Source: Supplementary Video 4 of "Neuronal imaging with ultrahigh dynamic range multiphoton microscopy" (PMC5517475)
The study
The authors build an electronic add-on for two-photon microscopes that adjusts laser power pixel by pixel ("active illumination", AI) and test it in mouse brain, in slices and in living animals.

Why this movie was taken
It is one of three recordings of odor stimulation under different illumination settings. This one is conventional two-photon imaging, AI off, fixed laser power, set higher than in the companion low-power recording. It shows mitral/tufted cells and dendrites in the olfactory bulb of an isoflurane-anaesthetised Thy1-GCaMP3 mouse, imaged in vivo through a craniotomy (mitral cells were imaged 300–350 µm deep). Grey is GCaMP3 fluorescence, brighter when calcium rises; red appears to mark pixels where the detector is saturated, as in the paper's figure. Odorants used in the study were amyl acetate and 2-methyl butyraldehyde; which one, and when it starts, is not stated. Single panel, 50 frames, 3.2 frames per second (about 16 s if no frames were dropped), no clock or scale bar.

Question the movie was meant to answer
How does fluorescence in cell bodies and dendrites behave over the odor trial at this laser power, and where and when, if at all, does the detector saturate?

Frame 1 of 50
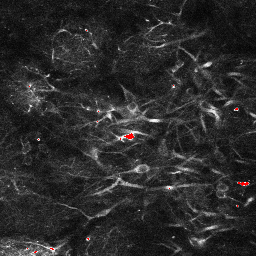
Mitral and tufted cells are the olfactory bulb's output neurons. Each typically sends an apical dendrite into one glomerulus, where its tuft receives glutamate from sensory axons carrying one receptor type, and spreads lateral dendrites that meet inhibitory granule cells. Odor should depolarise selected glomeruli; spikes travelling into the dendrites then admit calcium, which GCaMP3 reports with a lag of hundreds of milliseconds, slow enough to follow at 3.2 frames per second.

This plane seems to graze the border between glomeruli and external plexiform layer: fine dendritic tufts fill rounded territories at the upper left, left edge and lower left corner, while somata and long, branching dendrites crowd the centre and right. Many cells here are therefore probably tufted rather than deep mitral cells. Several somata appear as rings because GCaMP3 is largely kept out of the nucleus, a sign of healthy expression.

The network is presumably at rest, but one frame cannot separate high calcium from high expression or a thick process in focus. The detector already saturates in a central soma or thick process, a structure near the right edge, scattered puncta and parts of the lower left glomerulus, so further calcium rises there would be hidden. Dimmer cells still have headroom.

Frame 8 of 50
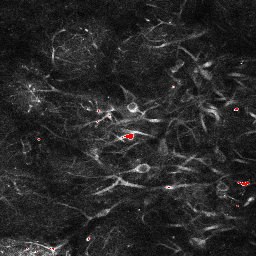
One output neuron, the ring-shaped soma just above the saturated central structure, probably fires a brief burst of spikes that raises its calcium. Its cytoplasm brightens within the first second, saturates along its lower edge until about 1.9 s, and no longer saturates by 2.2 s, though it stays brighter than at the start. A slow rise and incomplete fall suit calcium entry through voltage-gated channels followed by extrusion and slow GCaMP3 unbinding. A nearby dendritic segment saturates over much the same period, but I cannot trace it securely to this soma.

Elsewhere the brain mostly seems to move through the focal plane, probably with breathing. A pear-shaped soma to the right fades and returns with its dendrite, and the soma below loses and regains its dark nucleus. Axial shift may therefore contribute to the bright ring too, although its brightening outlasts these swings.

No glomerulus brightens as a unit, so there is no sign yet of odor-driven input; this looks more like spontaneous or breathing-linked activity.

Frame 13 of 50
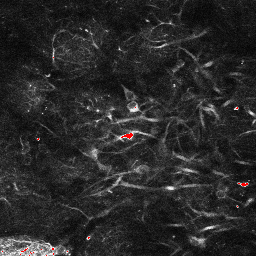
The glomerulus at the lower left now probably receives a strong volley of sensory input. Between 3.4 and 3.8 s its whole tuft territory doubles in brightness, with new saturated spots, while the other glomeruli do not change. Such sharp confinement fits receptor-specific axons releasing glutamate onto the tufts of their own mitral and tufted cells, where calcium enters through NMDA receptors and voltage-gated channels. This is the first good candidate for an odor response, although onset is unmarked and a spontaneous or inhalation-driven burst remains possible.

The tissue shift repeats about every 1.1 s, slow but plausible for breathing under isoflurane, and returns most exactly every 2.2 s. At the matching position 2.2 s earlier this glomerulus was little more than half as bright, so movement alone is an unlikely cause.

The ring-shaped soma rises again, saturating most widely at 2.8 s and easing to a single spot by 3.8 s. Its peak precedes the glomerular surge, so that glomerulus probably does not drive it.

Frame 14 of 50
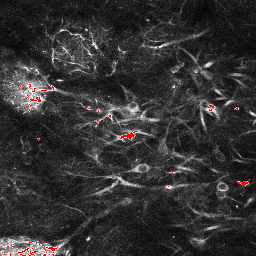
A second glomerulus joins the response: between 3.8 and 4.1 s the tufts at the left edge go from barely visible to bright, with many saturated branches. Its principal dendrite now stands out where the branches converge, and a shaft runs toward the central cells. The lower left glomerulus saturates along longer branches, and a dendrite leaving it also becomes visible. Calcium is therefore probably rising in tufts and apical shafts together, as expected when synaptic input triggers spikes that spread back through the dendrite.

Tuft branches in the upper left glomerulus brighten more modestly, and a looped process on the right newly saturates. Such staggered, graded recruitment makes an odor response more likely, since receptors differ in affinity and glomeruli in latency, though a strong inhalation remains possible.

The ring-shaped soma near the right edge also brightens, well beyond its earlier breathing-linked swings and with its nucleus still dark, so its calcium is probably rising. The pear-shaped soma right of centre is only slightly brighter than when it was last in focus, so movement may explain it. The central ring-shaped soma no longer saturates.

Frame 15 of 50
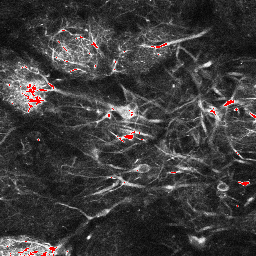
The response now spreads to more glomeruli. By 4.4 s the upper left glomerulus brightens across its tuft, with saturation along several branches, and its neighbour to the right emerges as a rounded field of fine processes. A further tuft territory at the right edge nearly doubles in brightness within one frame, and a thick process at its border, probably an apical dendrite, saturates. Dark gaps between these territories persist, so this is not a general gain in brightness. In two companion recordings of this field the glomeruli light up in the same order, from lower left to upper right, so an odor response is now very probable, although no onset is marked.

Beside the central ring-shaped soma, a second and larger soma fills with bright signal and saturates in spots. The shaft from the left-edge glomerulus runs into it and is probably its apical dendrite, so synaptic drive there could now be making it spike. The ring-shaped cell remains next to it with a dark nucleus.

Right of centre a mesh of fine dendrites appears over the pear-shaped soma; tissue shift and calcium cannot be separated there.

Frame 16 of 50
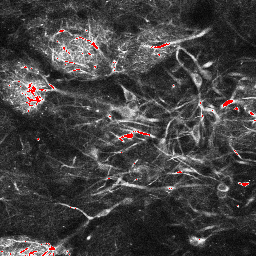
The glomerular response is now near its plateau. By 4.7 s the left-edge and lower left glomeruli are just past their peaks and keep most of their saturated branches, the right-edge one stays bright, and the upper left glomerulus and its right-hand neighbour fill further with fine, diffuse tuft signal. Continued sensory input probably sustains this, although GCaMP3's slow decay would also stretch a short burst, and saturation hides any further rise in the brightest branches.

The triangular soma above the central ring-shaped cell has brightened at each frame since 4.1 s while its nucleus stays dark, so it is probably being recruited as well.

The rest of the cell layer also shifts with the tissue. A pear-shaped soma not clearly seen before comes into view beside the upper right glomerulus, and its process and a second one meet at that glomerulus's edge. The large soma at the end of the left-edge shaft dims and stops saturating within 0.3 s, probably through movement, while the glomeruli stay bright through the same shift, which favours real calcium there. Saturation also lengthens along a dendrite beside the central bright structure, where calcium and focus cannot be separated.

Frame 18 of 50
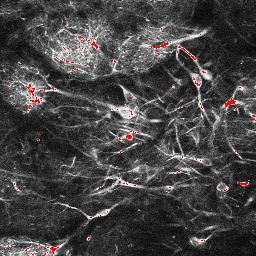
Two output neurons beside the upper right glomerulus now probably fire together. By 5.0 s the pear-shaped soma and its neighbour brighten and saturate, as does the neighbour's dendrite, and both cells stay bright at 5.3 s. The pear-shaped cell already showed its outline and dark nucleus at 4.7 s, so its rise is probably calcium. The neighbour is less certain, because it takes the place of blade-like processes that fade from this spot, so the plane has moved too. Their dendrites converge at the glomerulus's edge, so they may be sister cells, sharing receptor input and perhaps coupled by gap junctions, as mitral and tufted cells can be (PMC12637039). They brighten after its tuft, as expected if glomerular drive recruits them.

At 5.3 s the left-edge glomerulus's shaft looks continuous with the large soma beside the central ring-shaped cell, which saturates again; this strengthens their link, although it brightens in phase with breathing. The ring near the right edge reaches its brightest and saturates in spots. The spindle-shaped soma on the dendritic path from the lower left glomerulus also gains saturated spots, with the same caution about movement.

The upper glomeruli are at their peak, while the left-edge and lower left ones have already lost about a third of their rise.

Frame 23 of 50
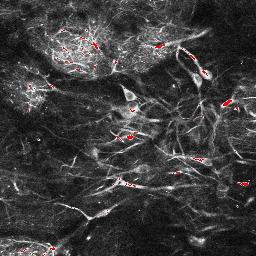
The glomeruli now diverge: the left-edge and lower left ones wind down while the upper pair stay active. From 5.3 to 6.9 s the two that responded first fall to between a third and two fifths of their peak rise, over more than one breathing cycle, and the left-edge tuft's saturated branches shrink to a few spots. The upper left glomerulus keeps about nine tenths, so focal shift or bleaching alone is an unlikely cause. Sensory drive to the early pair has probably weakened, through receptor adaptation or local inhibition, leaving calcium to be cleared and GCaMP3 to unbind. In other work glutamate input to different glomeruli also differs in duration and in adaptation over successive inhalations (PMC8059884).

The paired output neurons differ in strength. The pear-shaped soma loses its saturation by 6.9 s, while its neighbour saturates most widely at 5.9–6.2 s, then eases; sister cells often respond differently (PMC5890244).

The triangular soma saturates at its apical pole from 5.6 s and is easing by 6.9 s, and the ring near the right edge falls most of the way to its starting level with its outline intact, so both probably had brief calcium rises. Another soma, right of centre, saturates broadly at 6.2 s and partly recovers, which may be a later burst, but movement also sharpens its outline. A short process near the left edge saturates until 6.2 s, then pauses.

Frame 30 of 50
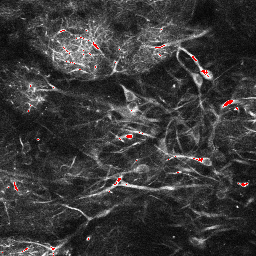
Calcium now probably peaks in a branching dendrite below the central cells, which began to brighten with the tufts but reaches its maximum after the left-edge glomerulus has wound down. Saturation spreads through its branch point and right arm from 6.9 to 8.1 s, then largely leaves the arm by 9.1 s while persisting at the branch point. This suits spikes invading the dendrite, followed by calcium clearance, perhaps faster in the arm. Tissue position now recurs about every 1.4 s, so breathing may have slowed, and most exactly every 2.8 s; at the matching position 2.8 s before its peak the branch point was dimmer, so the rise is not explained by movement alone. The short process near the left edge saturates again, in a second bright phase whose source I cannot trace.

The upper left glomerulus stays active with slightly fewer saturated spots; the left-edge tuft fades further. The pear-shaped soma stays almost free of saturation while its neighbour keeps saturating.

The right-of-centre soma saturates at 7.5 s, eases, then saturates again less widely at 9.1 s, when the tissue position matches, so movement may explain what I called a burst, on top of slowly falling calcium.

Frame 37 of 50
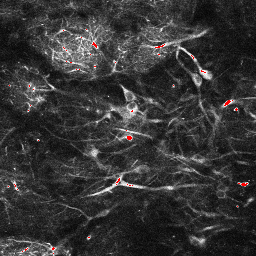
The odor-linked activity is now mostly in decline in the tufts. From 9.1 to 11.3 s the right-edge glomerulus falls fastest, from about two thirds to less than a third of its peak rise, and the thick process at its border dims slowly with it. The upper left glomerulus keeps a bright tuft but loses saturation along several branches, so sensory drive there is probably waning; the left-edge tuft changes little.

The branching dendrite below the central cells brightens once more. Saturation shrinks to a few spots by 9.7–10.3 s, then strengthens at the branch point and returns to the right arm from 10.6 to 11.3 s. This comes about 2.8 s after its last peak, the interval at which tissue position repeats best, and at matching positions the dendrite is dimmer than before. It may therefore reflect breath-locked input or focus, on a falling calcium level, rather than a new burst.

The pear-shaped soma's neighbour saturates broadly with its dendrite at 10.6 s, then retreats to a streak. This could be an inhalation-locked burst, but its timing also follows tissue movement.

The right-of-centre soma loses saturation by 10.0 s and dims steadily, yet its outline is visible again at 10.6 s, so its calcium has probably fallen while movement blurs it at times.

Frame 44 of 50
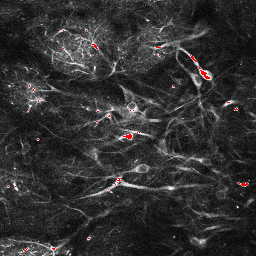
The glomeruli keep winding down, and the right-edge one is back at its starting brightness by 13.4 s, so sensory drive there has probably ended and its calcium been cleared. In the upper glomeruli diffuse tuft signal and saturation fall to about half of their peak rise, while the left-edge tuft is nearly steady.

The pear-shaped soma's neighbour brightens again. It loses all saturation by 12.5 s, then between 13.1 and 13.4 s saturates across its soma and along its dendrite. The best-matched tissue position, 2.8 s earlier, showed the same pattern slightly stronger, and smaller peaks fall in between, in step with movement. This is therefore probably a recurring focal or inhalation-locked peak on slowly falling calcium, rather than a fresh burst.

The process bordering the right-edge glomerulus shrinks from broad saturation at 11.9 s to a spot at 13.4 s, probably a real calcium decline along with its tuft. The branching dendrite's right arm clears again, with saturation left mainly at the branch point. Fine dendrites left of the central ring-shaped soma gain saturated spots from 13.1 s, but the same spots saturated before the odor response, so focus is the likelier cause.

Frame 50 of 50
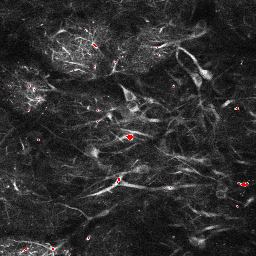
The output neurons settle as the record ends, still above their starting level in some units. The branching dendrite brightens briefly once more: at 13.8 s saturation spreads from its branch point into both arms, then retreats by 14.4 s and stays confined near the branch point. This peak again comes about 2.8 s after the previous one, and its arms dimmed at the same stage of the earlier cycles, so breath-locked input or focus is as likely as a separate volley of spikes.

The pear-shaped soma's neighbour loses saturation by 14.1 s, regains a smaller patch at 14.7 s, then loses it again. That return coincides with a tissue position like that of 13.4 s, so movement or inhalation sets its timing; the weaker peak still favours falling calcium.

The upper pair of tufts still hold more than two fifths of their peak rise and the left-edge tuft is nearly steady at a low level, so slow clearance, residual drive or a small focal change persists; the right-edge glomerulus stays at its starting level. Saturation along the lower left glomerulus's dendrite recurs at matching positions, probably through focus. The central structure stays saturated, leaving its activity unreadable.

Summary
Mitral and tufted cells receive odor-driven input in glomerular tufts and carry it to their somata and dendrites, where spikes admit calcium that GCaMP3 reports. For about 3.4 s only scattered cells brighten, some with breathing-related movement. Glomeruli then light up in sequence, reaching half of their rise at about 3.7 s (lower left), 4.0 s (left edge), 4.2 s (right edge and upper left) and 4.3 s (upper right). Two companion recordings of this field show the same order, so this is very probably the odor response, although onset is unmarked. By 5.3 s somata and dendrites also brighten, including a large soma that the left-edge shaft seems to feed, the triangular soma and the ring near the right edge.

The lower left and left-edge tufts lose half of their rise by about 6 s, the right-edge one by 10 s and the upper pair only by about 13 s. The upper pair still hold more than two fifths at 15.3 s. The branching dendrite peaks late, near 8.1 s. Its later peaks, and those of one paired neuron, recur with tissue movement on a falling level. Breathing moved the plane throughout, and a lasting small shift between 4.4 and 5.6 s replaced some structures with others, so part of the lasting gain since the start may be focus.

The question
The movie answers partly. Fluorescence rises mainly in tufts from 3.4 s, then in some dendrites and somata, and falls at different rates. Saturation is present from frame 1, in a central structure, one near the right edge and scattered puncta, over about 0.1% of the field. It spreads through the lower left and left-edge tufts in frames 13–14 and into the upper tufts, paired somata and dendrites by frame 18, with a maximum near 0.7% at 5.0 s. It retreats from the left-edge tuft by frame 23, but persists or recurs in the upper left tuft, one paired soma and the branching dendrite through frames 30–44. By frame 50 it covers about the starting area, mostly as spots plus the two persistent structures. Saturation hides peak calcium, while unmarked onset and movement limit timing.

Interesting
The glomeruli that respond first also fade first: lower left and left edge within about 2 s of their peaks, the upper pair over some 8 s. The companion recordings repeat this contrast, so I am confident of it, less of its cause. Receptor adaptation may differ between glomeruli; in other work the time course of glutamate input itself differs among them (PMC8059884) and habituation is mainly peripheral (PMC4585128). Repeated trials at several concentrations, imaging sensory axon release alongside tuft calcium, would test it.

The paired neurons send dendrites to the edge of the same glomerulus and brighten together at 5.0 s, but one keeps saturating later while the other dims. They may be sister cells with different output, as recorded elsewhere (PMC5890244). Because both also wax and wane together with movement, confidence is moderate for the difference in strength and low for sisterhood. Tracing dye-filled cells and paired recordings would test it.

After 7 s the upper and right-edge glomeruli and the branching dendrite wax and wane about every 2.8 s, while the lower left glomerulus tends to vary in opposition. Inhalation-locked input staggered between glomeruli, or a slow tilt of the tissue, could produce this. Confidence in the rhythm is moderate, in its cause low. Fast, unsaturated volume imaging with a respiration trace would test it.

